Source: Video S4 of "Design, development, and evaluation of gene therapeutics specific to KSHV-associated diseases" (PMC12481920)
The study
The authors build an AAV8 vector carrying an engineered thymidine kinase (TK) gene under KSHV terminal repeats and a KSHV lytic promoter (AAV8-TR2-OriP-TK), and test it in cells with and without Kaposi sarcoma-associated herpesvirus (KSHV). TK converts the prodrug ganciclovir (GCV) into a compound that inhibits DNA synthesis.

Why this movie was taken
It is one of four treatments (mock; GCV; GCV + OTX015; GCV + SAHA). This one should be 5 μM GCV with 1 μM SAHA, a histone deacetylase inhibitor known to reactivate KSHV. The cells are KSHV-infected and vector-transduced, probably iSLK/KSHV, though the caption does not name the line. Single panel: transmitted-light image in grey with green fluorescence overlaid; green is probably GFP carried by the KSHV genome (not stated for this movie). Printed clock runs from 0 to 3 d 18 h, apparently about 3 h per frame. Scale bar 400 µm; field 0.93 x 0.69 mm.

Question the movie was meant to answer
How do the number, shape and green signal of these cells change, if at all, over almost four days of this treatment?

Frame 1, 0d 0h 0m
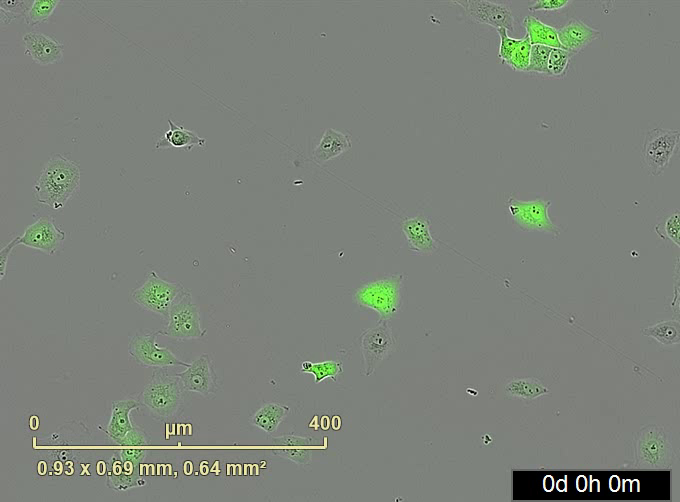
These are adherent human cells, probably iSLK, carrying latent KSHV. In latency, known from other work, the viral protein LANA binds the terminal repeats and tethers viral episomes to host chromosomes, so the genomes are copied and inherited as cells divide while most lytic genes stay silent in closed chromatin. The vector is built to exploit this: its terminal repeats should recruit LANA, and its lytic promoter should drive TK when the viral switch protein RTA appears. SAHA, by blocking histone deacetylases, should favour that switch; TK would then phosphorylate GCV, and cellular kinases would complete a nucleotide that stalls DNA synthesis. The test is whether cells stop multiplying, enlarge or die.

At the start the culture is sparse, with roughly 35 to 40 cells, single or in small groups, and ample room to grow. Most are flat and well spread, with clear nuclei and nucleoli, so they are attached and largely healthy; a couple are compact with retracted edges, perhaps stressed or still spreading. Most carry some GFP, but several are barely above background and a few are far brighter than their neighbours. This probably reflects how open the reporter is in each cell's viral chromatin more than episome number: with another recombinant KSHV, GFP per cell did not track the count of LANA dots (PMC4234296). In the common iSLK-BAC16 line GFP is constitutive (PMC12152104), so if these cells are similar, brightness alone does not show lytic reactivation.

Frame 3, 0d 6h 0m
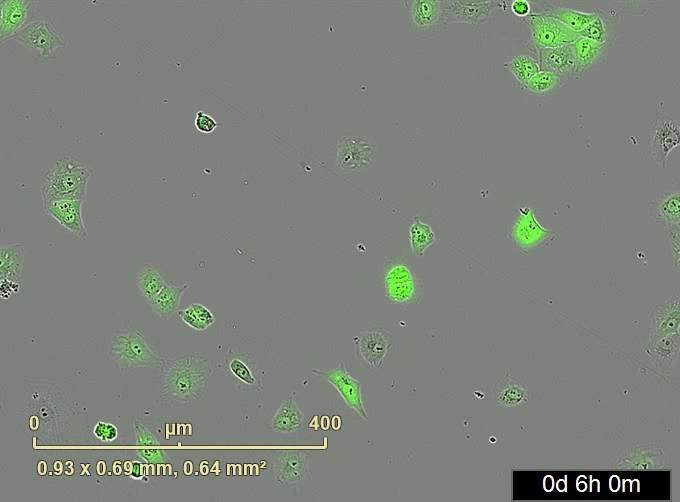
The culture is still cycling, so the treatment has not yet imposed a general block on division. The clearest case is beside the large cell group, where two small round cells pressed together at 3 h, probably daughters just out of mitosis, give way to two flattened neighbours at 6 h. Near the left edge a flat cell rounds up by 3 h and has re-spread with two nuclei by 6 h. In the lower-left group, a rounded cell and a flat one at 3 h become three cells, consistent with another division. The brightest central cell, with one nucleus at 0 h, contracts into two lobes at 3 h and holds two nuclei by 6 h, so it has either divided or become binucleate.

Such early divisions are expected: SAHA must first open viral chromatin, RTA and TK must accumulate, and phosphorylated GCV acts only when DNA is copied, so cells already past S phase could divide unaffected.

One compact bright cell has spread into a spindle, so its retraction was reversible, whereas the dim retracted one has rounded further. GFP shows no culture-wide rise; rounding concentrates it in a thicker cell, so those bright cells need not be expressing more.

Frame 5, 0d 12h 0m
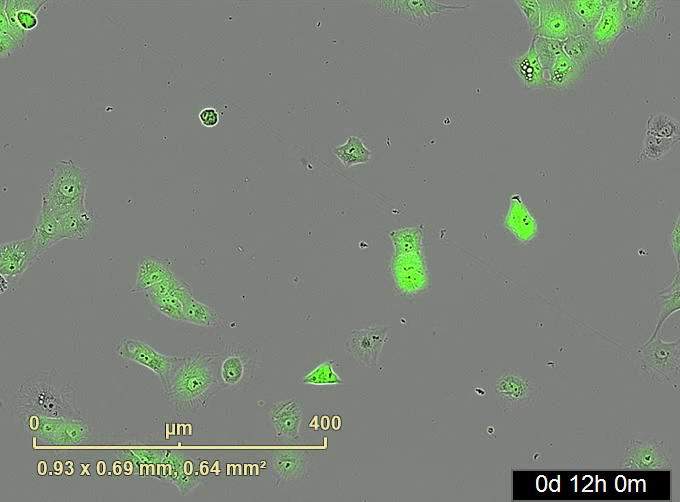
The culture keeps dividing through 12 h, so the TK/GCV arm has still not imposed a general block. At the right edge, a single flat, dim cell at 6 h is replaced at 9 h by two small, round, touching cells, which become two spread neighbours by 12 h: a full round of mitosis and re-attachment. Near the lower-left corner, the lobed, bright round cell of 6 h gives way to two flat cells with ordinary GFP, so its brightness was largely the thickness of a dividing cell. At 12 h a smooth round cell in the top-left group looks mitotic.

The dim isolated cell has stayed round for at least 6 h, far longer than a normal mitosis, so it is probably stressed, dying or arrested. Vacuoles now appear in two neighbouring cells of the large group, probably the sisters that re-spread at 6 h, and in a flat, dim cell at lower left, perhaps reflecting stress or altered membrane traffic. The former bright spindle has contracted into a small triangle, showing how reversible shape still is.

GFP is now rising: cells that did not divide carry about 1.4 to 1.6 times the total signal they had at 6 h, so they are accumulating GFP and not merely changing thickness. SAHA relieving silencing of the reporter would explain this; lytic reactivation and TK activity cannot be inferred from it.

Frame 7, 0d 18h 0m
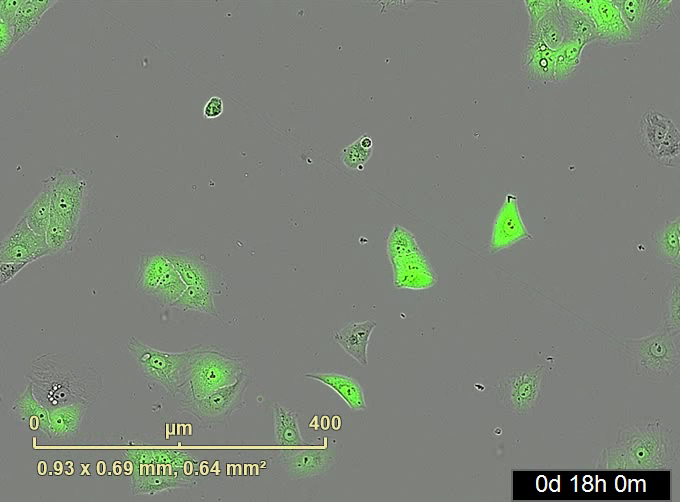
Division has become hard to find over these six hours: no cell clearly gives rise to two spread daughters, whereas earlier intervals had clear cases. The one candidate, the smooth round cell in the top-left group at 12 h, has flattened by 15 h, but too close to the field edge to follow two daughters with confidence. This could be the first sign of slowing, from SAHA itself (HDAC inhibitors often arrest cells in G1) or from TK-activated GCV, but with so few cells and 3 h sampling it could also be chance. The oval cell in the lower group simply flattens against its neighbour, so it was re-spreading rather than dividing.

Stress is more visible. The isolated central cell contracts and throws out a cluster of blebs at 15 h, then partly spreads again by 18 h with a couple of round bodies still attached, so this was not completed death. Vacuoles are more obvious in the lower-left cell, while those in the large group have become fewer and larger, probably by fusion. The dim round cell has still not recovered.

GFP keeps climbing without division: total signal rises about 1.3- to 2-fold in each isolated cell or group that can be followed. In another KSHV reporter system an HDAC inhibitor reversed silencing of the virus-borne GFP (PMC4234296), so SAHA could do this directly, and lytic reactivation remains unproven.

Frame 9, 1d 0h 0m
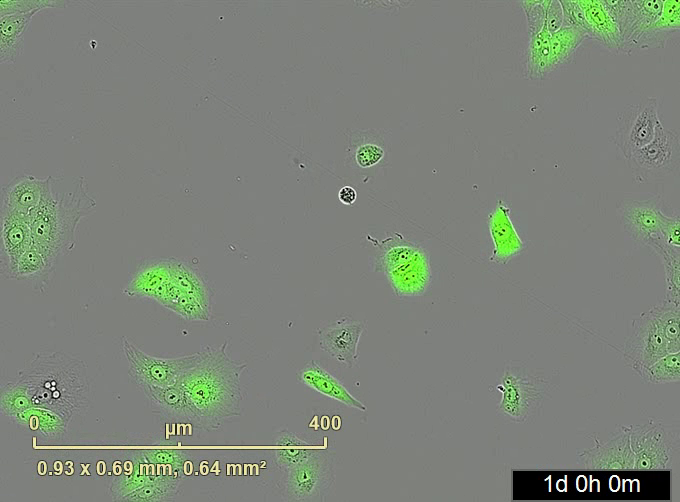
The cells are mostly migrating and reshaping rather than multiplying. Over a second six-hour stretch no cell rounds up and yields two daughters: the trio at lower left keeps three nuclei, and the left-hand group keeps four while it compacts and extends a thin lamella. Extra nuclei at the right edge could be a missed division or cells entering the field. This modestly strengthens the case for slowing, but arrest by SAHA and by TK-activated GCV would look alike. Earlier divisions have still left more cells than at the start, about 45 to 50 attached.

The dim round cell, still in place at 21 h, is gone by 24 h. A similar grainy round body lies nearer the centre, so the cell probably lost adhesion and drifted, consistent with dying, though identity is unproven. The blebbed central cell has shed its round bodies but stays compact and attached. Vacuoles have almost cleared in the large group yet persist, fewer and larger, at lower left, so that stress can be reversible.

GFP rises further, most in the crescent-shaped group, whose total signal grows about 1.4-fold with no added cells. Thickness alone would not raise the total, so these cells are making GFP faster than they lose it. SAHA raising reporter transcription is the simplest reading; lytic reactivation is not required.

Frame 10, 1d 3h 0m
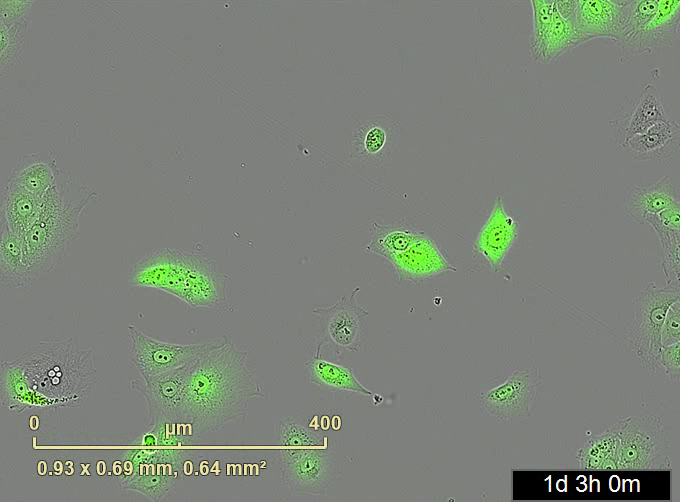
The cells remain motile and attached, but a third interval passes with no cell clearly yielding two daughters, so the case for slowed proliferation strengthens a little. One possible exception is a small, bright, round cell newly visible in the bottom group; it could be entering mitosis or dying, and whether it divides and re-spreads will help decide.

Most survivors are remodelling their adhesions. The central pair stretches from a rounded mass into a tapered diamond, and the dim cell below draws in its sheet but extends thin processes, one reaching the neighbouring spindle. HDAC inhibitors can alter actin and cell shape in other lines, but ordinary migration would look similar.

Damage stays local. Beside the still-vacuolated cell at lower left, one GFP-positive cell has become a narrow, coarsely granular strip, suggesting contraction or early death, and a cell in the lower-right corner has filled with coarse dark granules. The floating grainy body is gone, consistent with a detached, non-viable cell. GFP now levels off after roughly doubling since 12 h in the cells that could be followed; the plateau does not say whether reactivation or TK activity has begun.

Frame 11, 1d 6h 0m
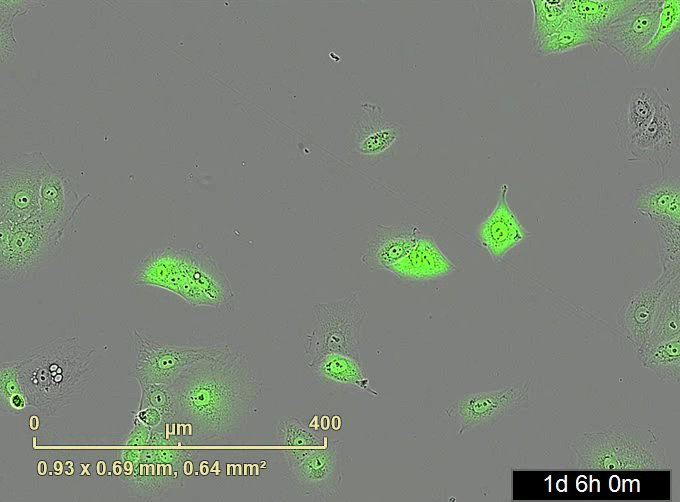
Two cells now look as if they are dying, while the rest stay attached and mobile, and again no cell clearly yields two daughters. The small round cell in the bottom group, which I had left open as a possible mitosis, has not re-spread as a pair. A round body slightly higher in the group, probably the same cell, has lost most of its GFP and sits against dark granular material. That fits a failing membrane leaking cytosolic protein, though the 3 h gap leaves its identity uncertain. Beside the vacuolated cell, the granular strip has given way to a compact, dense, GFP-bright body, consistent with apoptotic collapse. Neither death can be assigned to SAHA or to TK-activated GCV.

Shape remains reversible: the dim central cell, drawn in at 3 h, has re-spread a broad thin sheet against the spindle, and the isolated cell above the pair extends a new lamella. Its earlier retraction was therefore not commitment to death. GFP shows no general rise.

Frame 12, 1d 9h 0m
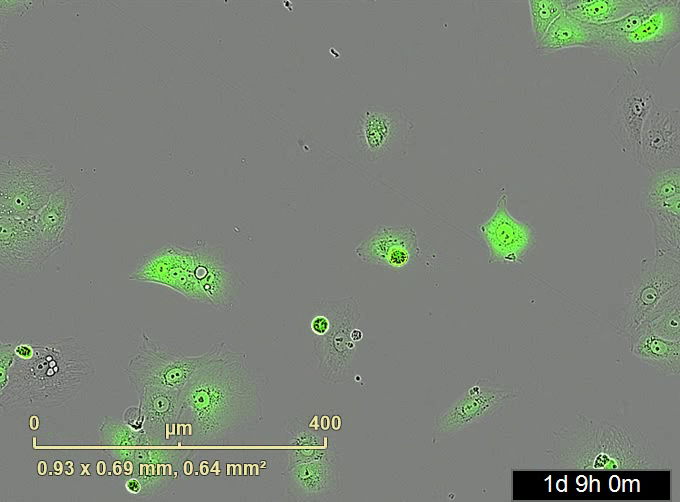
Death now moves beyond isolated cases: at least two well-spread, GFP-bright cells appear to have collapsed within 3 h. In the central pair, the brighter partner is replaced by a compact, coarsely granular sphere resting on its dimmer, still-spread neighbour. Below, the bright spindle is gone, and a similar sphere, probably its rounded remains, sits across the dim flat cell, with smaller bodies nearby that may be fragments. Mitotic rounding is possible, but shrinkage and coarse clumping favour apoptosis, and retained GFP suggests membranes have not yet leaked. Another bright granular body appears in the bottom group.

In both pairs the brighter cell collapsed and the dimmer survived, as might happen if viral load or lytic entry sensitised cells to TK and GCV. Yet the very bright diamond-shaped cell remains spread, and SAHA toxicity or lytic replication could also kill. In the crescent-shaped group a vacuole has enlarged, suggesting stress among survivors; no division is evident.

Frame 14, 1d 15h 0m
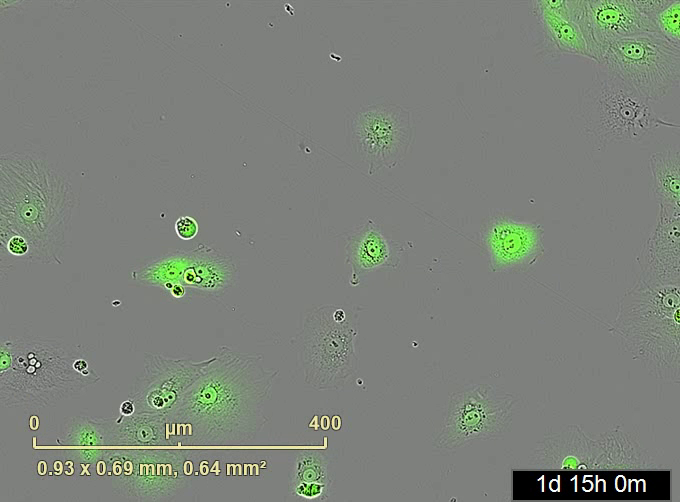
Death is now spreading through the culture, with cells of only moderate GFP collapsing too. In the left-hand group, a flat neighbour at 12 h has given way to a granular sphere by 15 h; a similar sphere replaces a cell at the right edge, and one of the bottom pair has become a dense body. The crescent-shaped group falls from four nuclei at 1d 9h to three at 12 h and two at 15 h, as a dense GFP-positive body appears at its lower edge and then a large granular sphere just above it, so two of its members have probably died. The sphere on the central cell persists at 12 h and then disappears without two daughters spreading, which favours death over mitosis. These newer losses weaken my suggestion that the brightest cells are most sensitive, since the very bright diamond-shaped cell survives.

The dense body beside the vacuolated cell loses most of its GFP by 12 h, consistent with late membrane failure. In the crescent and bottom groups, granular bodies now lie within or over living cells, possibly engulfed.

Survivors stay broad and flat, the left-hand one showing stress-fibre-like striations, and no clear division occurs. Arrest fits, but SAHA, lytic replication and TK/GCV remain inseparable.

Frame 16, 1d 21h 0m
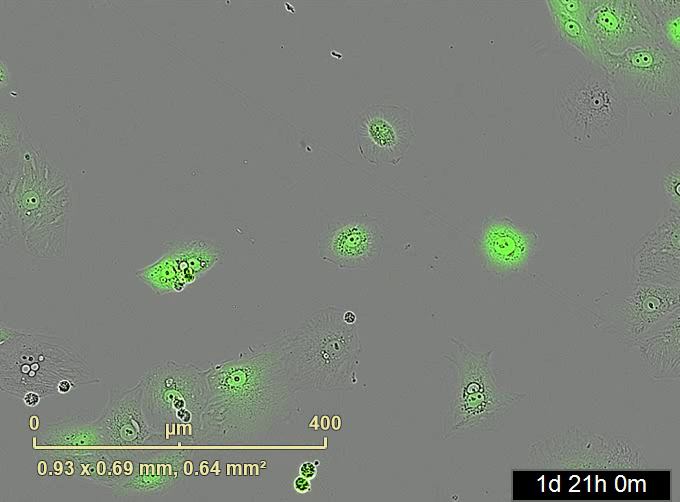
The culture is splitting into cells that complete death and survivors that enlarge without dividing. In the bottom pair, the last spread partner collapses by 18 h, leaving only granular, GFP-bright spheres at 21 h, so both members are now lost. The sphere beside the left-hand flat cell detaches by 18 h, and the large one above the crescent-shaped group gives way to smaller granular bodies against those cells, consistent with apoptotic fragmentation. Bodies in the bottom group now have distinct bright halos, so they may sit on the cells rather than inside, weakening my engulfment suggestion.

Survivors still adhere and move: the isolated central cell re-spreads, and the bottom group's broad GFP-positive cell reaches the dim flat cell. Some sheets exceed 100 µm, as when growth continues after the cell cycle stops. At lower right, a large perinuclear vacuole, or possibly a second nucleus, appears in one cell. No cell clearly divides, and the brightest cell survives. Arrest is increasingly likely, but its cause is unresolved.

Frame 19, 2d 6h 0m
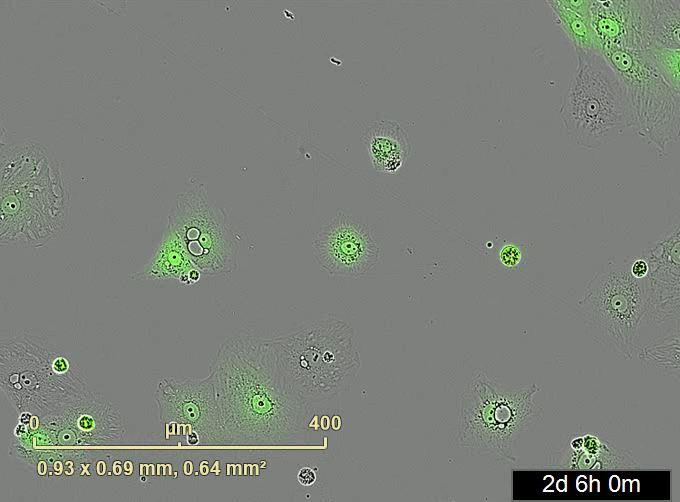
Death now reaches the brightest cell. It was still spread at 2d 0h, but by 2d 3h it has collapsed into a GFP-retaining granular sphere beside a small fragment, consistent with apoptosis and lasting through 2d 6h. I had used its survival against a link between GFP and sensitivity; it outlasted dimmer cells, so brightness still does not predict when a cell dies.

The remaining sphere of the dead bottom pair holds its GFP until 2d 3h and loses it by 2d 6h, at least 9 h after rounding, as expected if the membrane fails late.

Survivors vacuolate further. In the crescent-shaped group, vacuoles that exclude GFP swell beside one nucleus as the cells re-spread. At lower right, the ambiguous structure has become a large clear vacuole ringed by smaller ones, so it was not a second nucleus. Endolysosomal swelling or fusion is likely, yet these cells stay attached. With no clear division, losses go unreplaced; SAHA, lytic replication and TK/GCV remain inseparable.

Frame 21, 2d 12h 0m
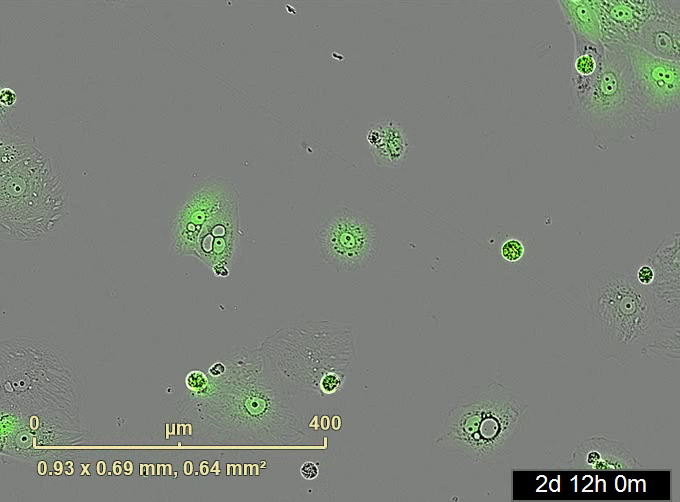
Death continues to thin the culture without replacement. In the bottom group, the moderately GFP-positive cell on the left collapses by 2d 9h into a coarse, GFP-retaining sphere, leaving debris where it had been spread; the sphere has not divided or re-spread by 2d 12h, favouring apoptosis over mitosis. Two spheres leave the lower-left group, while others appear at the large group, the left edge and, later, the dim cell of the bottom group. Dead cells probably drift and re-settle, so some spheres I counted as local deaths may have been arrivals. Even so, the dim cell in the large group shrinks to a narrow, granular strip, suggesting that it is failing.

Vacuolation is dynamic: two vacuoles at lower left become one, which then shrinks, while the second cell of the crescent-shaped pair develops its own. The isolated central cell contracts and partly re-spreads. No division is evident, and the cause of arrest remains unresolved.

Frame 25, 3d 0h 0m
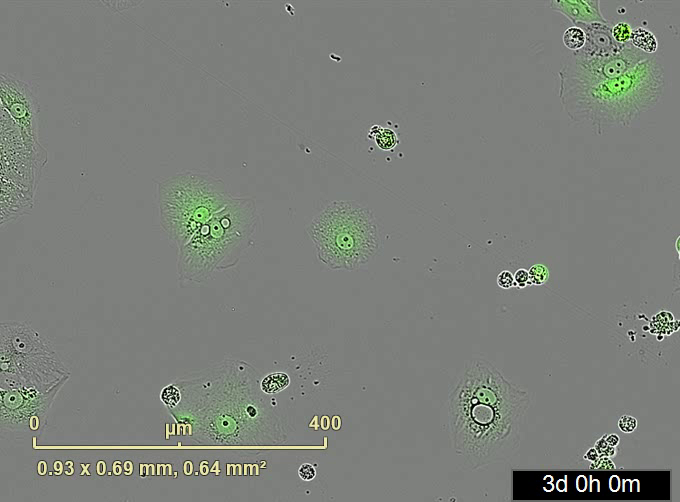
Death now reaches dim as well as GFP-bright cells, and nothing replaces them: roughly 15 attached cells remain and none clearly divides. Two cells of the large group are lost by 2d 15h, with granular spheres now over their neighbours. The dim flat cell of the bottom group shrinks gradually, then becomes a dense body beside scattered remnants, while the dim cell near the right edge stays spread until 2d 21h and fragments within 3 h. The isolated central cell, which had recovered from blebbing, finally rounds up and sheds fragments.

The sphere from the formerly brightest cell swells a smooth, GFP-filled blister at 2d 15h and is gone by 2d 18h, probably secondary necrosis after apoptosis; the trio later nearby may have drifted in.

Vacuolation need not precede death: the crescent-shaped pair re-spreads as its vacuoles shrink. The narrow cell I called failing in the large group still has a clear nucleus. Cause remains unresolved.

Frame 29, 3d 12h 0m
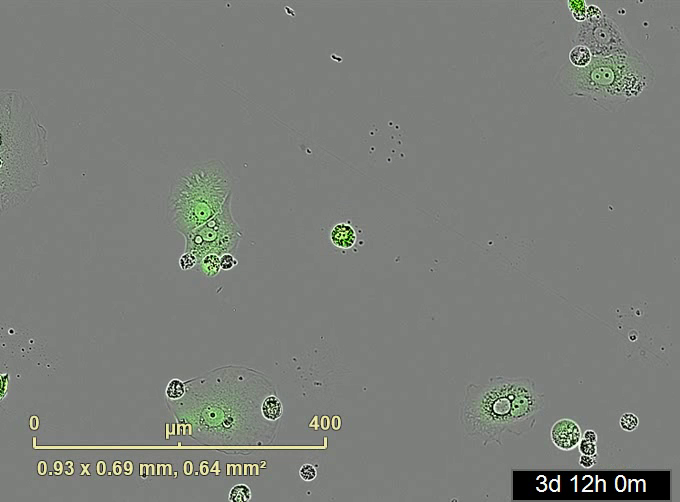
Death accelerates and still nothing offsets it: attached cells fall from about 15 to about 7, with no clear division. At lower left, three cells still spread at 3d 6h collapse into granular bodies by 3d 9h, and by 3d 12h little remains there but debris. The solitary flat cell near the middle likewise becomes a GFP-retaining sphere between 3d 6h and 3d 9h. At upper right, the bright spindle rounds up by 3d 3h, while its GFP-positive neighbour above is still partly spread at 3d 6h and rounded by 3d 9h. Cells can therefore persist for days, then fail within one sampling interval, as in apoptosis.

Dead cells do drift: the bright-and-dim trio vanishes by 3d 3h as a matching trio appears against the crescent-shaped pair. A granular corpse spreads over the surviving upper-right cell, perhaps being engulfed.

The lower-right cell contracts as its large vacuole shrinks, yet stays attached. Late death fits cumulative DNA damage from TK/GCV, but SAHA toxicity or lytic replication could also explain it.

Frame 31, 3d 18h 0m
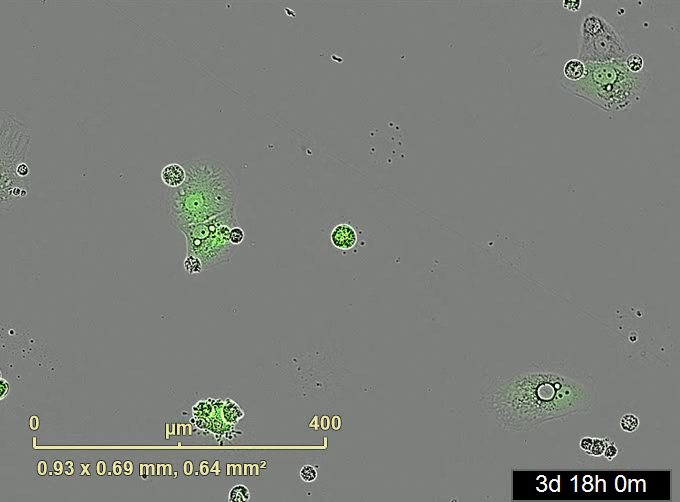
Death continues while a few cells still hold on: attached cells fall from about seven to six, against 35 to 40 at the start. The broad cell of the bottom group remains spread over 100 µm at 3d 15h, but by 3d 18h it has collapsed into a blebbing, GFP-retaining mass, apparently drawing in the corpses resting on it. This rapid contraction with GFP kept inside fits apoptosis.

Survivors may be clearing the dead. A GFP-bright sphere against the crescent-shaped pair loses its outline and becomes a granular patch over the lower cell, suggesting engulfment, though it could lie on top. The lower-right cell re-spreads despite its large vacuole, so vacuolation is still not a death sentence.

Overall, division ceased to be evident after about 12 h and death followed in waves, after an early rise in GFP per cell. The crescent-shaped pair has kept nearly the same total GFP since about 2d 0h, so its dimmer look comes from spreading thin rather than from losing the protein. Arrest followed by death fits TK-activated GCV, and the GFP rise fits SAHA opening chromatin, but neither separates TK/GCV from SAHA toxicity or lytic replication.

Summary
These KSHV-carrying cells probably hold the virus as latent episomes. By design, SAHA should open viral chromatin and promote RTA expression. RTA should then switch on vector TK, whose phosphorylation of GCV leads to stalled DNA synthesis. None of these molecular steps is visible here; the movie shows only their possible consequences.

Roughly 35 to 40 sparse, mostly spread cells divided until about 12 h and numbered about 45 to 50 at 1d 0h. From 12 to 18 h onward no division was clear, while cells kept migrating, enlarged (some sheets beyond 100 µm) and sometimes developed vacuoles. Over the first day GFP per cell rose about two-fold or more. Probable deaths appeared by 1d 6h and spread from 1d 9h, when spread cells collapsed within 3 h into granular, GFP-retaining spheres, as in apoptosis. The brightest cell fell by 2d 3h. About 15 attached cells remained at 3d 0h, seven at 3d 12h and six at 3d 18h. A halt to division followed by staggered death fits DNA-synthesis block, but SAHA toxicity or lytic replication could also produce it.

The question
The movie answers the descriptive question clearly. Attached cells rise by about a quarter in the first day, then fall about eight-fold to six at 3d 18h, although some cells and corpses drift across the field edge. Survivors become broad, flat and sometimes vacuolated (1d 9h, 2d 12h); dying cells become granular spheres (from 1d 9h) or a blebbing mass (3d 18h). GFP climbs between about 6 h and 1d 0h: groups followed at constant cell number gain 1.4- to 2.5-fold in total signal from 12 h to 1d 0h. It then levels off, and the field dims as bright cells die and survivors spread thin. The long-lived crescent-shaped pair keeps its total GFP to the end. SAHA relieving reporter silencing fits, since another HDAC inhibitor did this to a KSHV-borne GFP (PMC4234296), so the rise does not prove lytic reactivation.

In the companion movies, whose treatments are also inferred from file order, the untreated field becomes confluent and the GCV-only field still has many attached cells beside corpses. The heavier loss here therefore seems to need SAHA, but TK/GCV cannot be told from SAHA toxicity without SAHA alone, or SAHA plus GCV without the vector. The virus's own kinase ORF36 also activates GCV (PMC3561293), so lytic cells might be killed even without vector TK.

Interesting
First, vacuolation is not a death signal. The lower-right cell carries a large vacuole from about 1d 21h to the end, and the crescent-shaped pair's vacuoles swell and shrink. This could be endolysosomal or macropinocytic swelling. I am confident of the reversibility, not the origin; LAMP1 and dextran labelling would test it.

Second, death is staggered by days and GFP brightness predicts it poorly, even though brighter partners fell first in two pairs at 1d 9h. Timing may depend on TK level or on when each cell last entered S phase. I am moderately sure of the pattern. Reporters for RTA or TK, with FUCCI and a caspase dye, would test this in single cells.

Third, corpses rest on survivors and one seems to merge with a living cell at 3d 18h. In other TK/GCV systems toxic nucleotides are thought to reach neighbours mainly through gap junctions (PMC3701623); engulfed corpses could be a further route. This is tentative; confocal imaging with a pH-sensitive corpse dye and co-culture with TK-negative cells would test it.

